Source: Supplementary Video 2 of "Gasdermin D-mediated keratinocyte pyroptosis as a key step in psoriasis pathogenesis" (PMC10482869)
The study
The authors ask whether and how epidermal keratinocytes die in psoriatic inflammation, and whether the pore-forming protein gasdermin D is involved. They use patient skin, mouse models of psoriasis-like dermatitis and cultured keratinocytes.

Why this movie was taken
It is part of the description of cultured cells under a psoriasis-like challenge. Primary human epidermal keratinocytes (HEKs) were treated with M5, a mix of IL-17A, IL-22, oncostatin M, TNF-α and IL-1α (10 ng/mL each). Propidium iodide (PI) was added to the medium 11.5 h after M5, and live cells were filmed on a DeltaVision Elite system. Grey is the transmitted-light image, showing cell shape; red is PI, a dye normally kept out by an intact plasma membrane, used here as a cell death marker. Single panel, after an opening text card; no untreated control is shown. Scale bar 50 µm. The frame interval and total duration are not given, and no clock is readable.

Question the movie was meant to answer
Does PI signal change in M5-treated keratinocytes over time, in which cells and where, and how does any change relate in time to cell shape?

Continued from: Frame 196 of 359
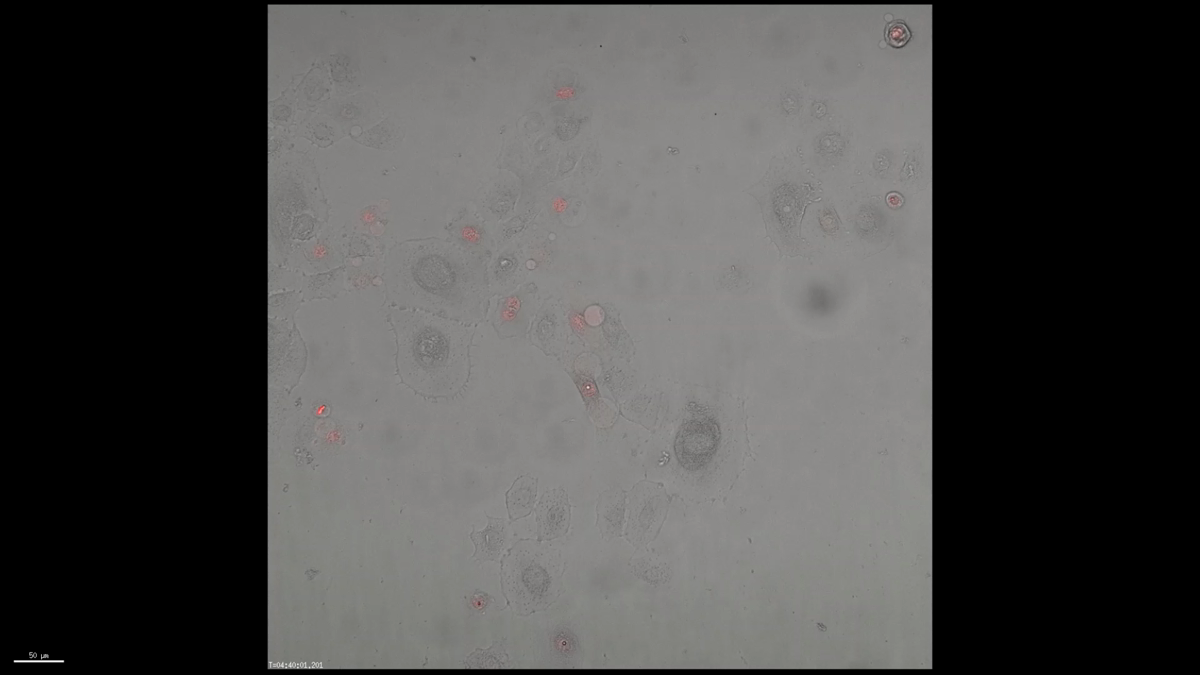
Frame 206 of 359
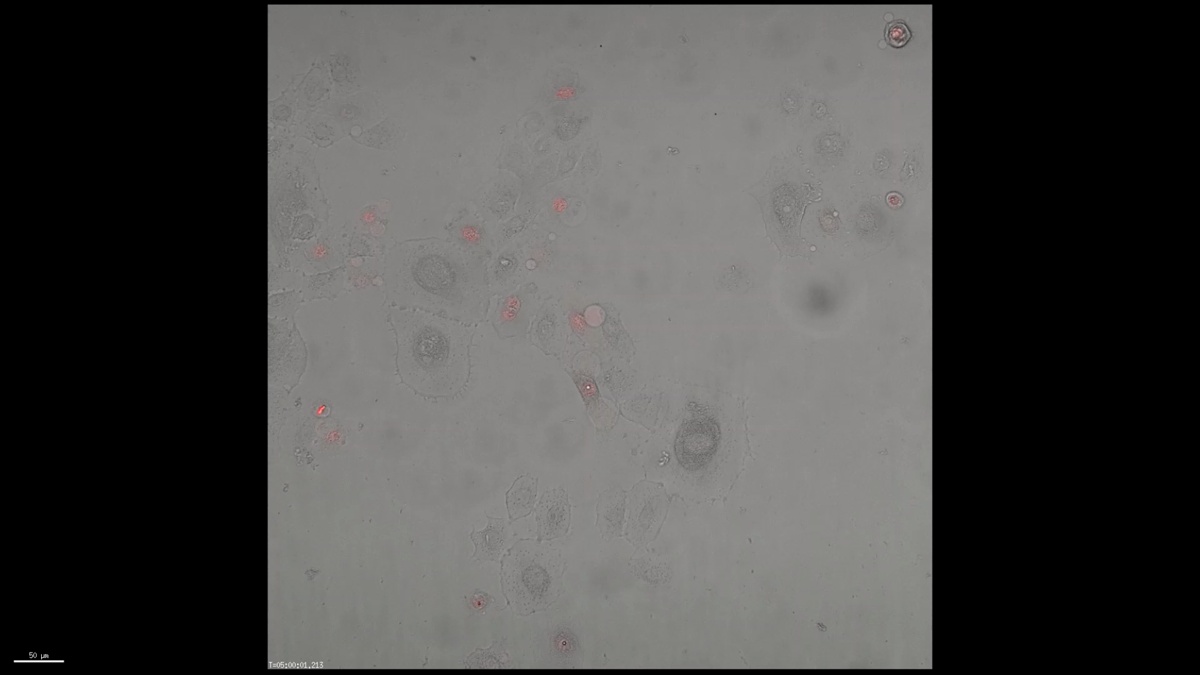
The small keratinocyte in the right-hand group is progressing from a weak leak to a lytic shape change over 20 minutes by the clock (now 5 h). A small, smooth bleb appears beside its nucleus, more than an hour after PI was first detectable. Dye entry clearly comes before blebbing here, the reverse of the cell beside the compact corpse. Ion and water entry probably lifts membrane from its cortex, but this does not single out gasdermin D. A second bleb, about 6 µm across, appears where the cell's thin lower margin borders the dark, flat neighbour. It lies within the leaking cell's outline, so it is probably its own; the dark, flat cell still excludes PI.

In the cell to the left of the upper large flat cell, the PI-tinged blebs stand out more, so its slow failure continues. The spindle cell's balloons pale further, consistent with thinning contents, while the oldest balloon continues to enlarge and remains tinted.

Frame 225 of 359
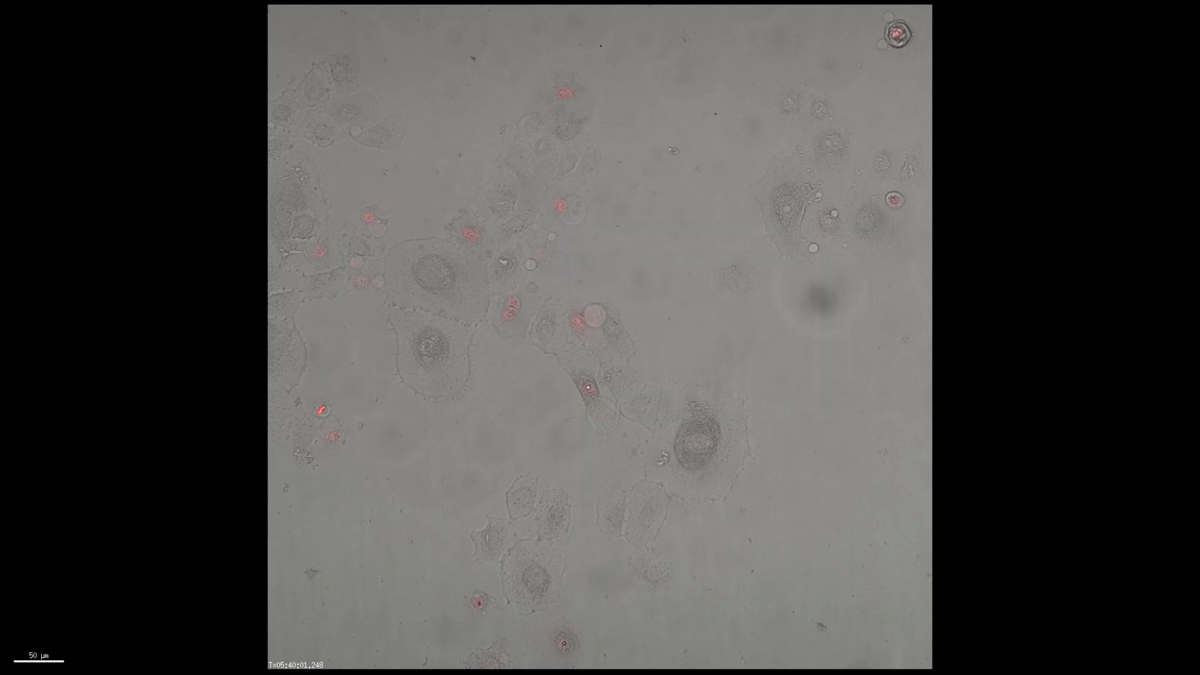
The keratinocytes in the right-hand group are advancing through lytic swelling over these 40 minutes by the clock (now 5 h 40 min). The small leaking cell gains slightly more PI around its nucleus while its blebs enlarge, the lower one from about 6 to 8 µm and with a slight PI tint of its own, as expected if it is filled from this cell. A further bleb appears on the folded upper border of the dark, flat neighbour, whose nucleus still excludes PI.

The lower, largest flat cell is probably starting to leak: a very faint, speckled PI tint lies over its nuclear region from about 5 h 20 min, without blebbing or retraction. If it strengthens, large flat cells are not resistant, only later to fail.

At the lower edge of the field, another keratinocyte becomes weakly PI-positive by 5 h 20 min and carries a smooth, PI-tinged balloon. The cell to the left of the upper large flat cell also gains PI more quickly.

The spindle cell's balloons stay pale but closed, while the oldest balloon still grows, to about 21 µm, so permeable cells can keep swollen envelopes for hours.

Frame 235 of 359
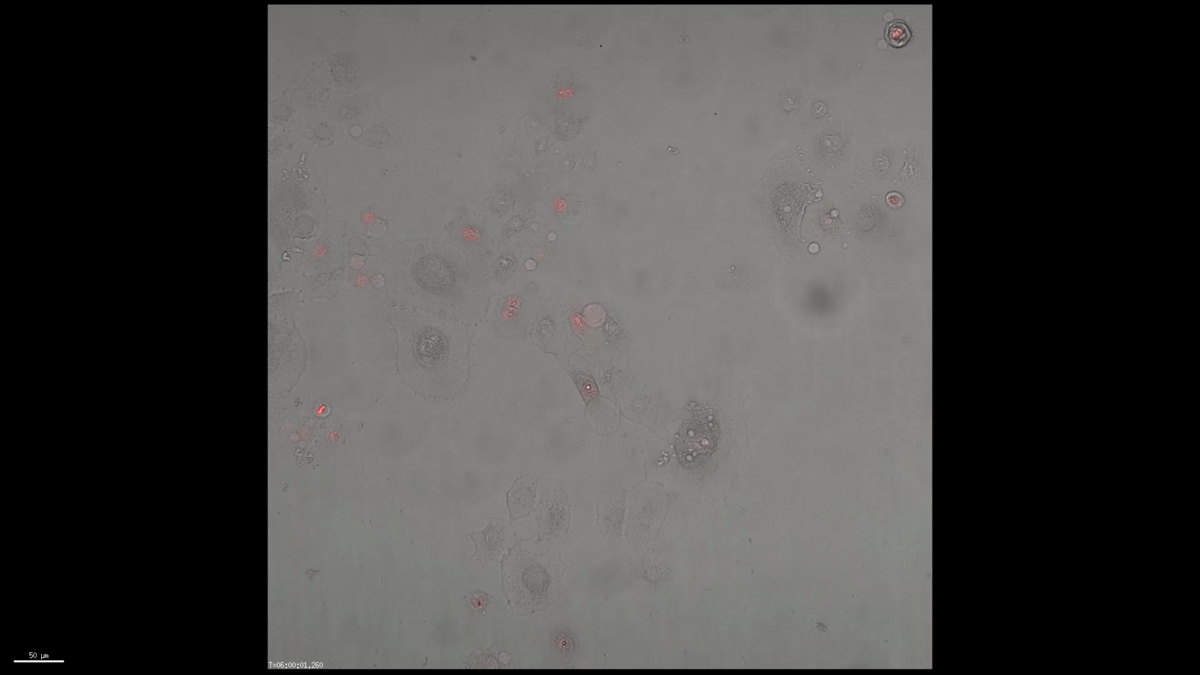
The largest flat keratinocyte is now undergoing lytic failure, so its faint speckled PI at the last time point was a real early leak and large flat cells are not spared, only later to fail. Within 20 minutes by the clock (now 6 h), several small, smooth blebs rise over and around its nucleus, and PI is slightly clearer there but still weak. A trace of dye thus preceded blebbing. Water entry is probably lifting membrane at many points over this broad cell, rather than inflating one large balloon.

Beside the bright compact corpse at the left edge, a second, faster failure appears: a cluster of PI-tinged balloons forms where a flat cell previously showed only a very faint trace. Their diffuse tint suggests dye bound to cytoplasmic RNA. In the left-hand colony, the slowly leaking cell beside the upper large flat cell also brightens sharply and its PI gathers over the nucleus, so a leak that was weak for hours has deepened quickly. Gasdermin D pores or another lytic route could produce any of these events.

The lower bleb of the small right-hand cell keeps growing. The other two large flat cells in the centre still exclude PI.

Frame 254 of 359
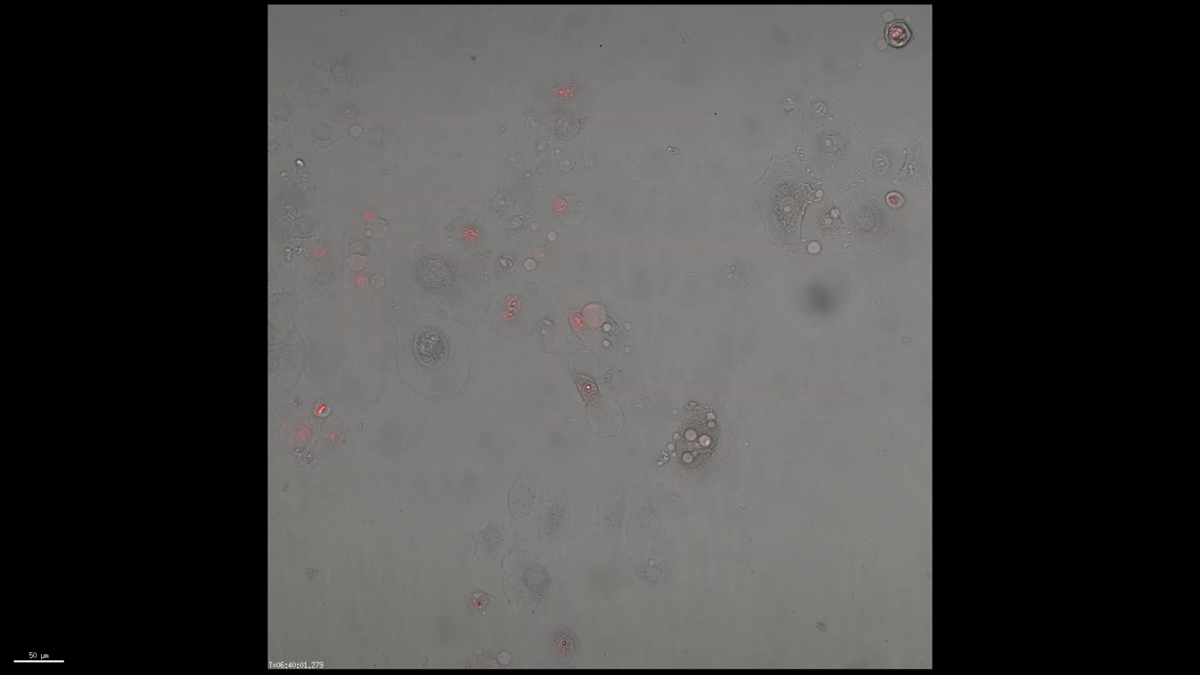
The largest flat keratinocyte is progressing through lytic swelling over these 40 minutes by the clock (now 6 h 40 min). Its many small blebs enlarge steadily, some to roughly 12 µm across, while PI over its nucleus nearly doubles, though it remains weaker than in the older casualties, and the cell stays attached. Ion and water entry is probably inflating separate patches of membrane where the cortex has let go, while the leak stains the nucleus slowly.

A new failure appears beside the oldest balloon: the adjoining keratinocyte puts out several small, smooth blebs by about 6 h 20 min, and they enlarge afterwards. It has no clear PI of its own, so blebbing comes before detectable dye entry. Being next to a dead cell could be chance or local influence.

In the right-hand group, the dark, flat cell acquires a very weak PI tint around its nucleus at 6 h 20 min and keeps it. A slight leak is probably beginning there without blebs over the nucleus.

At the left edge, PI in the recently ballooned cell strengthens into a patch, probably its nucleus, as its balloons become less distinct; swelling preceded strong staining there. The other two large central flat cells still exclude PI.

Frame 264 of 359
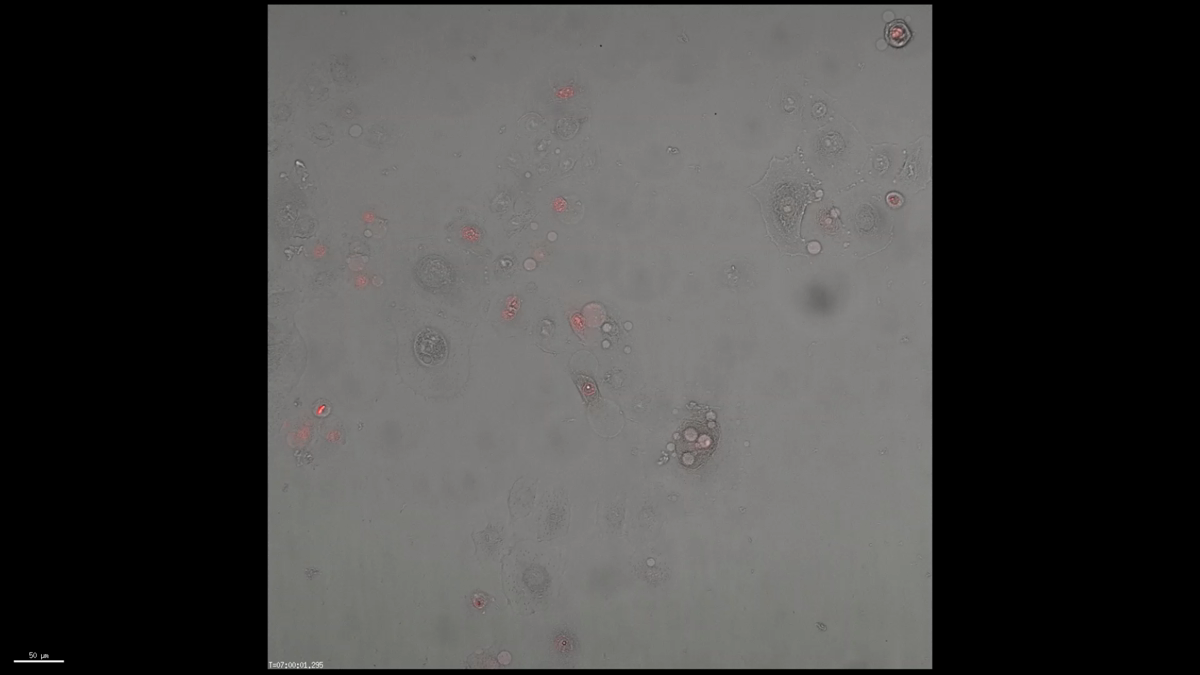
A previously quiet keratinocyte in the lower colony is visibly blebbing in this 20-minute interval (clock now 7 h). A spread cell at the colony's right side, which already carried a small vesicle beside its nucleus, now shows a slightly larger, smooth, rounded bleb there, about 7 µm across. A very faint PI tint already lies over its nucleus and strengthens a little, so a slight leak probably accompanies or precedes the swelling, as in the largest flat cell. The signal is still too weak to count this cell as dead.

The largest flat cell mostly holds its swollen state: its blebs barely enlarge and its nuclear PI rises only slightly, suggesting that swelling has slowed while the leak persists. The cell beside the oldest balloon keeps its blebs, slightly larger, still without clear PI of its own. The right-hand dark, flat cell keeps its weak perinuclear tint without blebs over the nucleus. The spindle cell's pale balloons are barely visible.

The other two large central flat cells still exclude PI, so failure remains asynchronous; its molecular route is still unresolved.

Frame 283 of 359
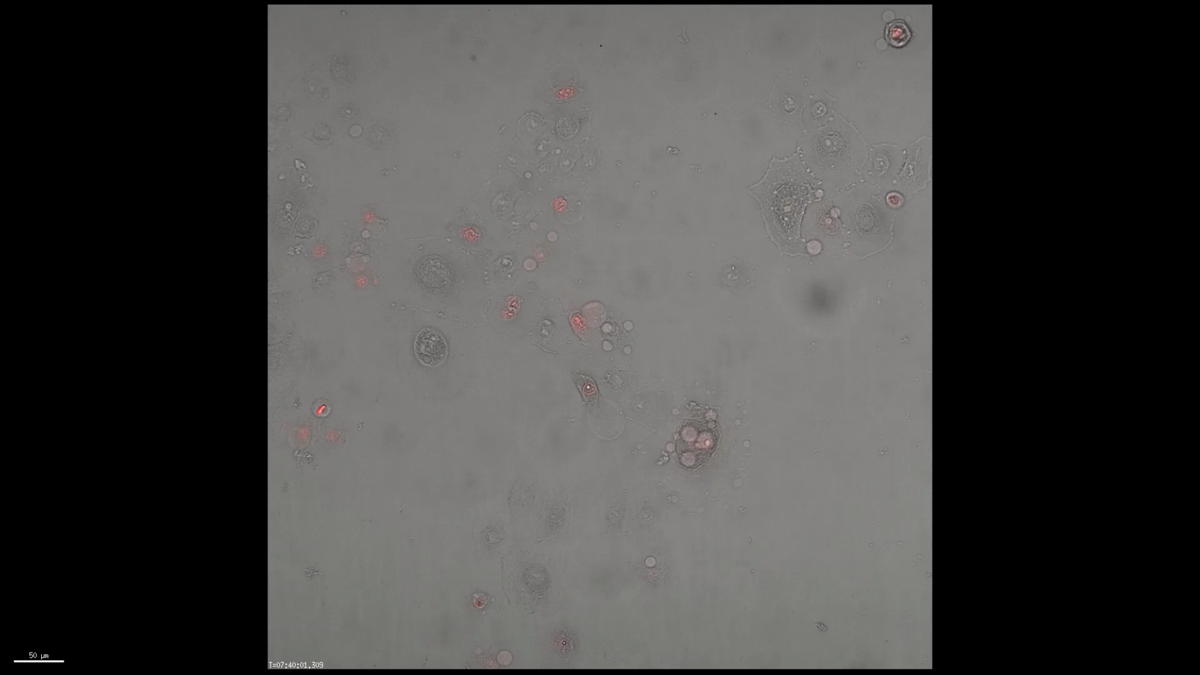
The lower-colony keratinocyte with the new bleb is now clearly leaking: over 40 minutes by the clock (now 7 h 40 min), the weak PI tint over its nucleus about doubles and the bleb enlarges and takes on a slight tint, while the cell stays spread. The trace of dye seen earlier was therefore a real leak.

In the largest flat keratinocyte, the leak is deepening while swelling slows. PI strengthens around its nucleus and spreads faintly through the cell body, while its main blebs grow only slightly and small, pale vesicles appear around its thin outer margin. Dye is probably accumulating on nuclear and cytoplasmic nucleic acids through a persistent leak, with membrane now also lifting at the periphery.

The cell beside the oldest balloon begins to show a weak PI tint of its own by 7 h 40 min, more than an hour after its first blebs. In the left-hand colony, the keratinocyte between two long-positive neighbours also gains a faint tint and small balloons. In the right-hand dark, flat cell, small round vesicles are just appearing around the nucleus, after its weak PI tint. The other two large central flat cells still exclude PI, so their barrier holds under the same cytokines.

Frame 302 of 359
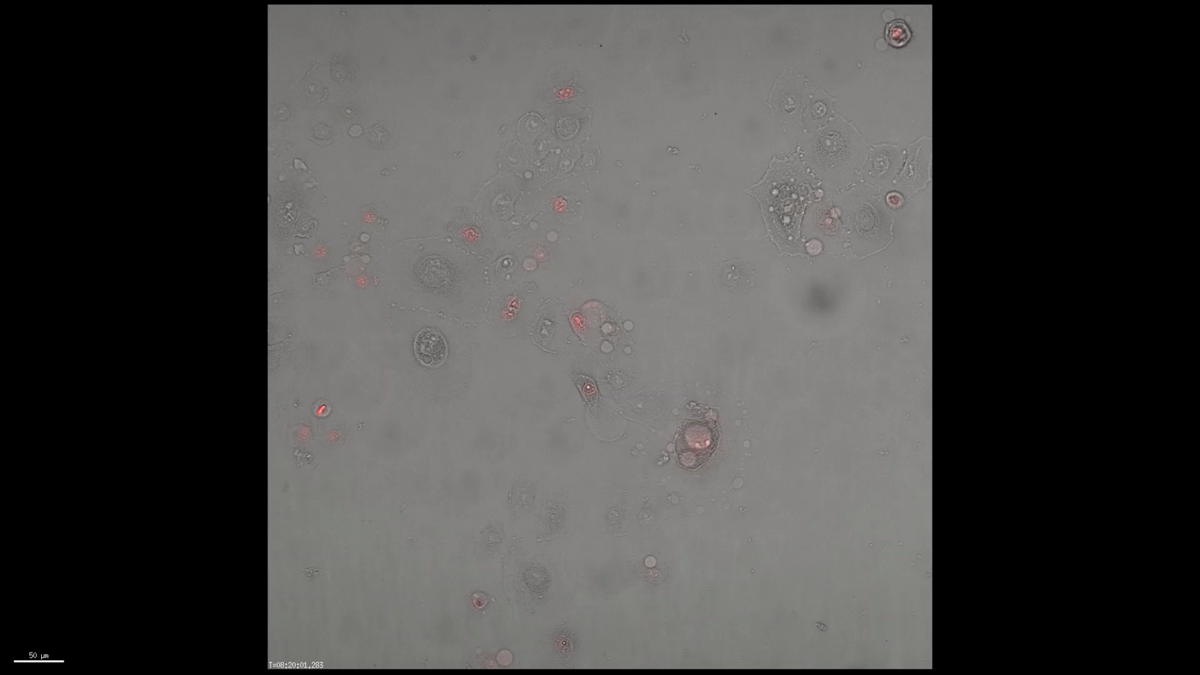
The largest flat keratinocyte is remodelling its swollen membrane. Over 40 minutes by the clock (now 8 h 20 min), two adjacent balloons over its nucleus give way by 8 h to one larger, PI-tinged balloon, roughly 25 µm across, which then holds. The membrane tethers between them probably let go, or the envelopes fused. PI concentrates in bright spots at the balloon's base, probably nuclear material, yet the smooth outline shows no visible rupture.

The dark, flat cell in the right-hand group is now blebbing or vacuolating over its own nuclear region: several smooth, round vesicles enlarge steadily to about 6 µm while the cell stays spread. Its very weak perinuclear PI, present since about 6 h 20 min, hardly changes. A slight leak therefore came before the visible shape change, and the leak is still far smaller than in the neighbouring small cell, where PI and balloon tint continue to rise.

The cell beside the oldest balloon also gains PI slowly. The other two large central flat cells still exclude PI.

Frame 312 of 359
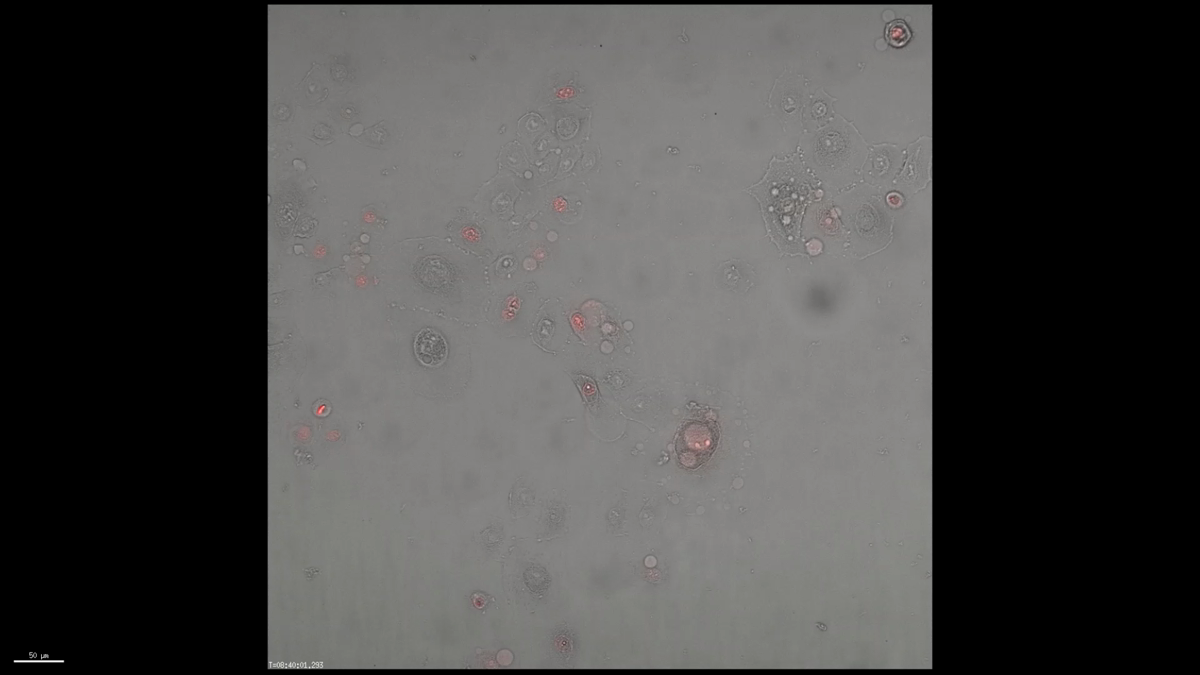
The keratinocytes are mostly holding their states over these 20 minutes by the clock (now 8 h 40 min), with no newly PI-positive cell. In the dark, flat cell of the right-hand group, the vesicles around the nucleus enlarge slightly, while PI there stays very weak and its spiky margin remains attached. Persistence makes brief, reversible blebbing less likely, but with so little dye this cell cannot be counted as dead; some vesicles could also be swollen internal compartments rather than surface blebs.

The largest flat cell keeps its merged balloon at nearly the same size while PI rises further, still concentrated in the spots at its base. The abrupt merger has therefore not led to visible collapse. Its envelope probably leaks ions and dye enough to limit further swelling, yet remains closed to bulk loss of contents, which fits gasdermin D pores but also other lytic routes. The cell beside the oldest balloon continues its slow gain of PI.

The other two large central flat cells still exclude PI.

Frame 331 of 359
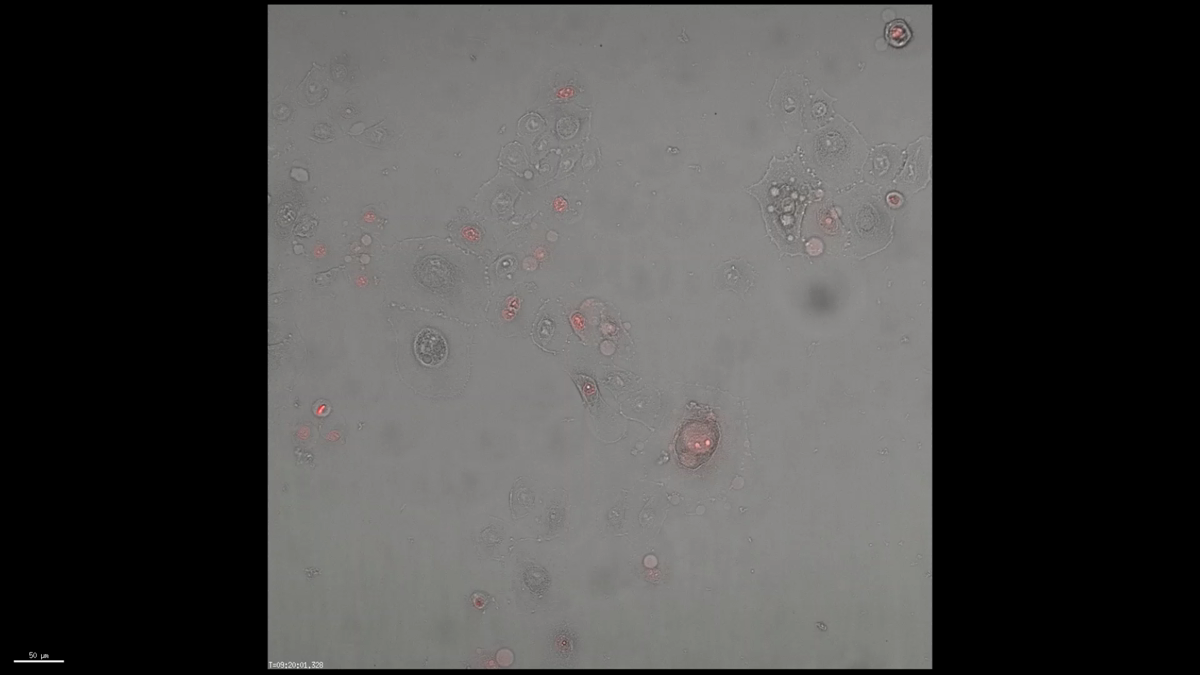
Slow lytic failure is now well established in the keratinocyte beside the oldest balloon. Over 40 minutes by the clock (now 9 h 20 min), PI over its central area and overlying bleb becomes clearly stronger, while a second bleb grows to about 15 µm. Its neighbour's balloon is losing tint at the same time, so the rising signal is probably its own. Blebs came more than an hour before detectable dye in this cell, and full staining takes hours longer. The oldest balloon itself pales and its outline becomes incomplete, while its cell's nucleus stays bright; its contents are probably thinning, as happened in the spindle cell.

In the right-hand group, PI in the small, early-leaking cell rises and gathers into a clearer central spot, probably as its nucleus condenses or binds more dye, and its lower balloon enlarges. The adjoining dark, flat cell's vesicles enlarge slightly, while PI around its nucleus remains very weak and its margin stays attached.

The largest flat cell stays swollen, with PI still increasing. The borders of its balloons become less distinct, perhaps through weakening or merging, though a slow focus change could contribute; no collapse is visible. The other two large central flat cells still exclude PI.

